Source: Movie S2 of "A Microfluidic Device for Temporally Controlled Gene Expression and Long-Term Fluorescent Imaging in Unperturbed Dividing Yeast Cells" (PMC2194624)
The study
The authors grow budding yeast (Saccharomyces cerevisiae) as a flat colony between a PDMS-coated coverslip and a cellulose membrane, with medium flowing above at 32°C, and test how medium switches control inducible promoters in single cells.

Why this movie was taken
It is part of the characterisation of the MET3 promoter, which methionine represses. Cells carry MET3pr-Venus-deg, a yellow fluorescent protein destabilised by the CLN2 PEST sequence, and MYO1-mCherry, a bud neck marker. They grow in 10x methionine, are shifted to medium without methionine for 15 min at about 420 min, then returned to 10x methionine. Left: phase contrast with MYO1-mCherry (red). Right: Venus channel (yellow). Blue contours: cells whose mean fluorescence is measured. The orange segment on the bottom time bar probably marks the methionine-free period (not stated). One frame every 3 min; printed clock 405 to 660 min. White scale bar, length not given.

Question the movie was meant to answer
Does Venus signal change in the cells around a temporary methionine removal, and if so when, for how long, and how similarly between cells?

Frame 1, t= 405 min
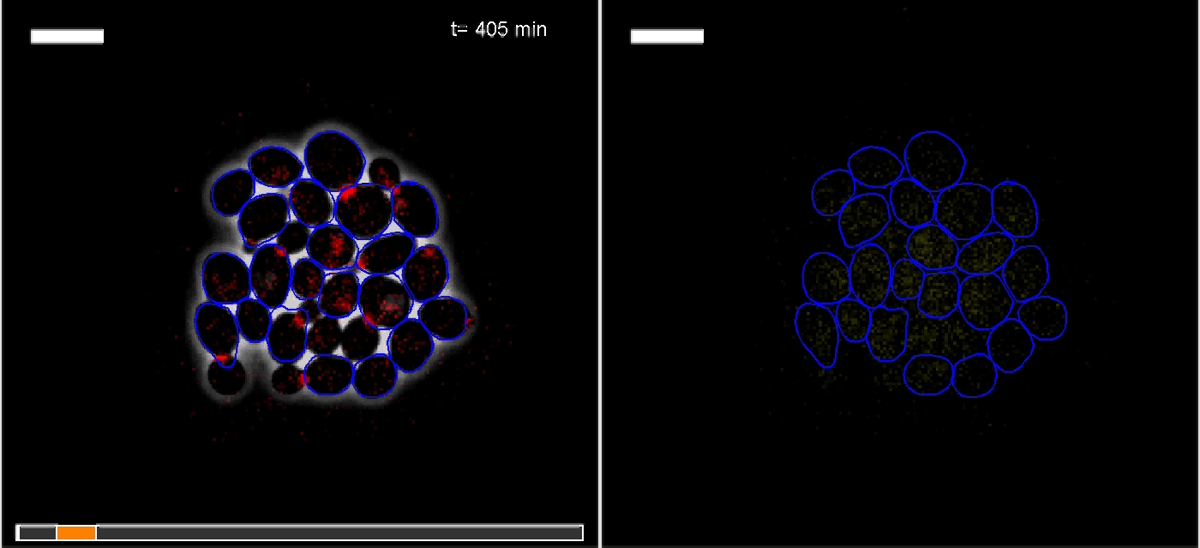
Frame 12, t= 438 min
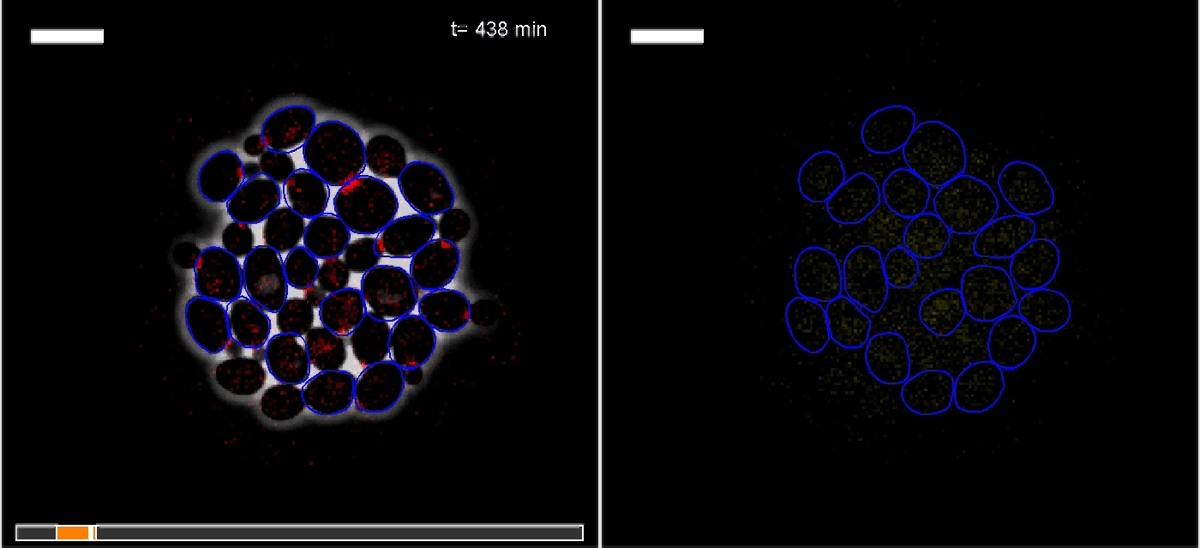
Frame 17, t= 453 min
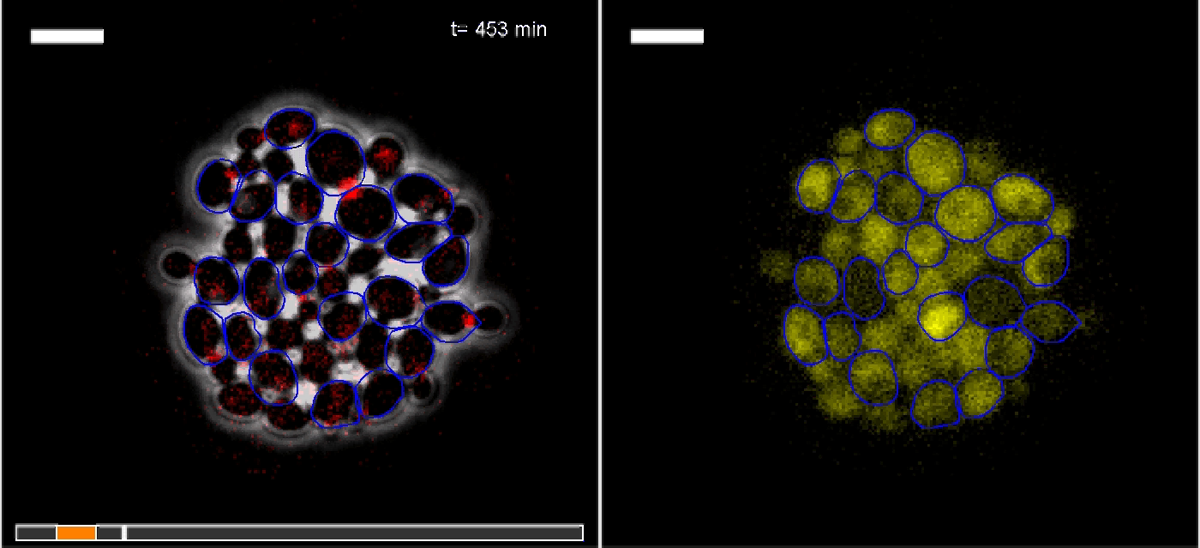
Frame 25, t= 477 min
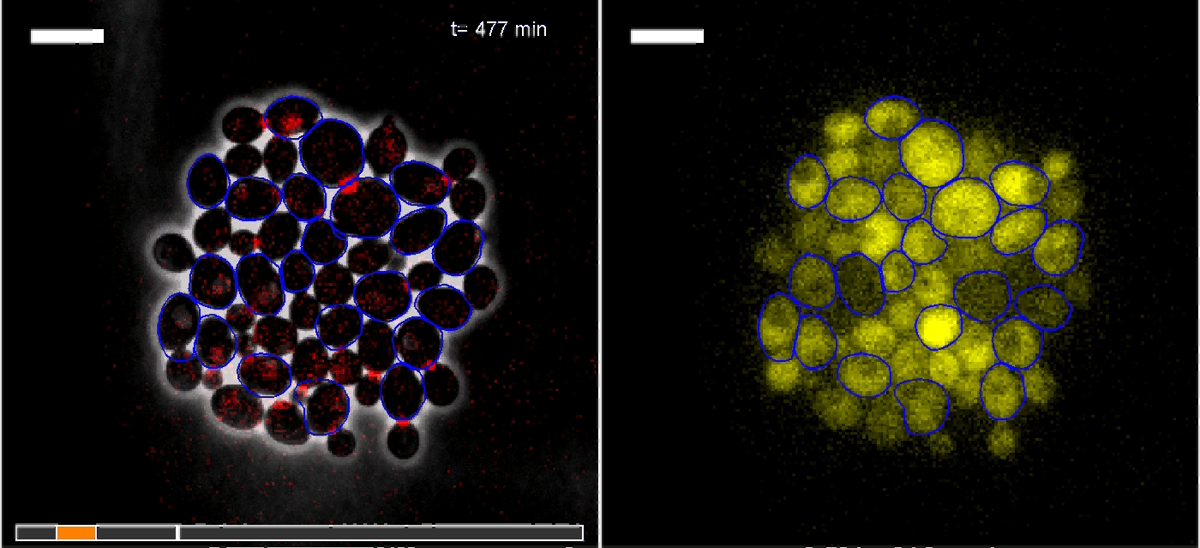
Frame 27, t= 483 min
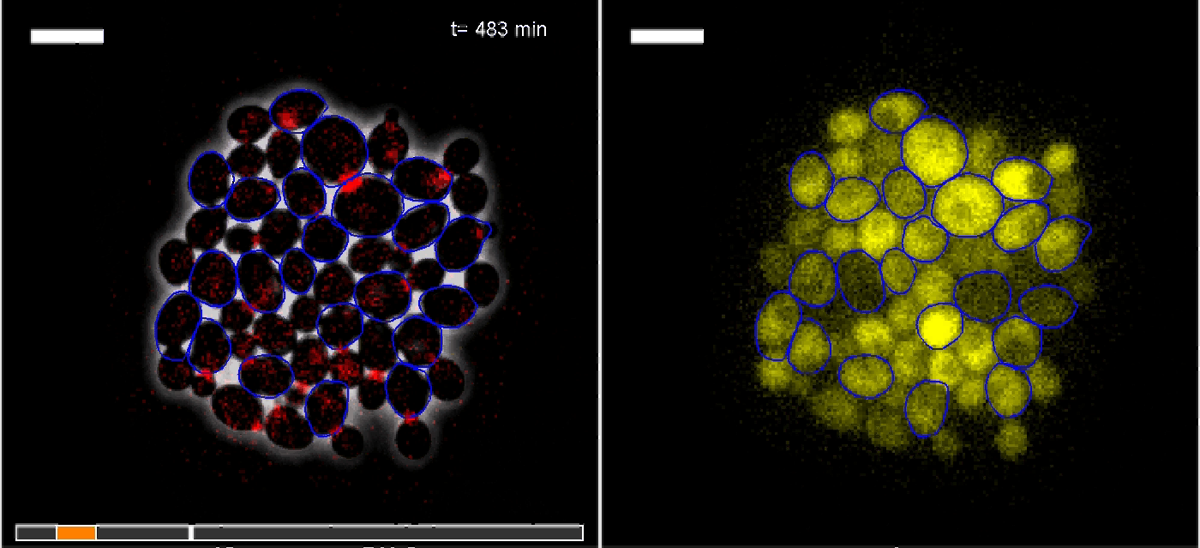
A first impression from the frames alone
One mother-bud pair keeps its Myo1 ring for at least 246 min, then loses it within about 3 min. Seen: Myo1-mCherry lies at this junction in every frame from 405 to 651 min and is gone by 654 min, while neighbours bud and lose their rings around it. Both partners enlarge about 1.5-fold in diameter while waiting. The delay spans the methionine gap and began before it, so the pulse did not start it. Established: Myo1 rings normally contract after mitotic exit. Inference: the long wait, continued growth and abrupt ring loss resemble a mitotic checkpoint arrest ending in repair or adaptation, rather than permanent failure of the ring. The start lies before the movie, so the delay is a minimum.

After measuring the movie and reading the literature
One yeast pair keeps its ring four hours
In a colony of normally dividing yeast, one touching pair of cells kept a band of division-ring protein between them for at least 246 minutes, roughly tripling in volume, and then lost the band between two pictures taken three minutes apart; why is untested.

What decides the cause could not be tested: this strain carries no nuclear, spindle or damage marker, ring assembly lies before the movie, and the movie ends 9 min after ring loss. What follows is 1 pair in 1 movie; a few frames from each of 3 other movies showed no match, and two of those use engineered arrests.

A Myo1-mCherry band lies between two touching cells at the top of the colony in all of frames 1-83 (405-651 min) and is gone in frame 84. It is the longest of 260 tracked red spots; 175 complete tracks have median 42 min, with rough tracking. The paper gives 73-83 min for a whole wild-type cycle, so 246 min is at least about three cycles.

The loss is not a display effect: junction signal falls from 240 to 101 between frames 83 and 84 while other rings read 163 and 147. Whether it is contraction is less sure. The bright area shrinks from frame 80, but the band is still 26 px wide one frame before loss, wider than its 18 px start, and frame 85 keeps a weak residue.

Both cells grew about threefold in volume, doubling in 124-145 min, against 78 min for the colony. They were already the largest contoured cells before the methionine gap, so the gap did not start the delay. Their upper-quartile Venus is the most alike of 120 pairs, by a small margin (0.068 against 0.079). Mean Venus drifts apart, probably because of a vacuole. A shared cytoplasm is therefore suggested, not shown.

The best reading is one rare delay before mitotic exit, about 65%. Stalled cytokinesis remains possible, about 20%: no rebudding was noticed, but it was not scored systematically. The first reader's "arrest" is partly supported; "checkpoint", "repair" and "adaptation" are untested. Light damage is not excluded as a trigger.

Fig. 2a prints this pair at four times up to 585 min, without comment in the passages read. Both cells were contoured, so one joined pair may count as two cells in Fig. 2b; this is inference.

The nearest paper opened, PMC4503340, follows long G2/M delays with a neck marker after telomerase loss and says that its early delays were not seen with active telomerase. What is left as new is a single description of ring and growth in a strain with no listed cell-cycle mutation. Its value depends on earlier frames, later fate and a count of such pairs.

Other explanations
1. Stalled cytokinesis after mitotic exit (about 20%). For: very large cells, very wide band, no marker of mitosis. Against: no new bud with its own ring was noticed on either cell in the frames viewed, whereas cells past mitosis usually rebud (established knowledge). Weak, because budding was not scored systematically and small cells abut the lower cell in frames 76-86.
2. Ring disassembly without division, as the end point of either state (about 20%, overlaps). For: width still 26 px one frame before loss. Against: bright area falls from frame 80, though gain changes could add to this.
3. Successive rings at one site (about 5%). For: start not seen. Against: no ring-free frame among 83.
4. Light damage as trigger (about 15%, overlaps). For: repeated exposure; cumulative light slows yeast growth (PMC7718758, abstract only). Against: other cells under the same light kept proliferating.
5. Old, polyploid or aneuploid cells with a long cycle (about 10%, overlaps). For: large in frame 1. Against: nothing decisive.
6. Display artefact (under 2%). Against: other rings persist in the same frames.

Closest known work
Nearest opened: PMC4503340, yeast lineages in microfluidics with a Cdc10-mCherry neck marker. Same: single cells with cycles far longer than normal, a large share in G2/M, some followed by normal cycling. Differs: telomerase was removed; the authors state that these early delays were not seen with active telomerase, apart from about 0.4% non-terminal arrests in a pol32 deletion strain, which speaks against assuming such delays are common in normal cells. Left as new here: the course of the Myo1 band and growth of one such pair in a strain with no listed cell-cycle mutation.
PMC11630823 (opened): induced irreparable break, large-budded arrest of 12-15 h, then adaptation. Same: long arrest and exit. Differs: induced damage; no ring followed in the passages read.
PMC6386581 (opened): oversized cells have metaphase delays partly relieved by deleting RAD9 or MAD2. Differs: oversize came first.
Titles and abstracts only: PMC7718758, PMC2701927 and PMC6545438.

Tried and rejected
Left-panel segmentation failed because overlays break contours; right-panel contours were used. Fixed-threshold ring width followed display gain and was replaced by half-maximum profiles. The methionine gap as cause was rejected because both cells were oversized before it. Display flicker as cause of ring loss was rejected using other rings. Mean Venus was set aside for the upper quartile because of the vacuole-like area in the lower cell; the mean differs between the two cells. Cytoplasmic separation after ring loss could not be tested.

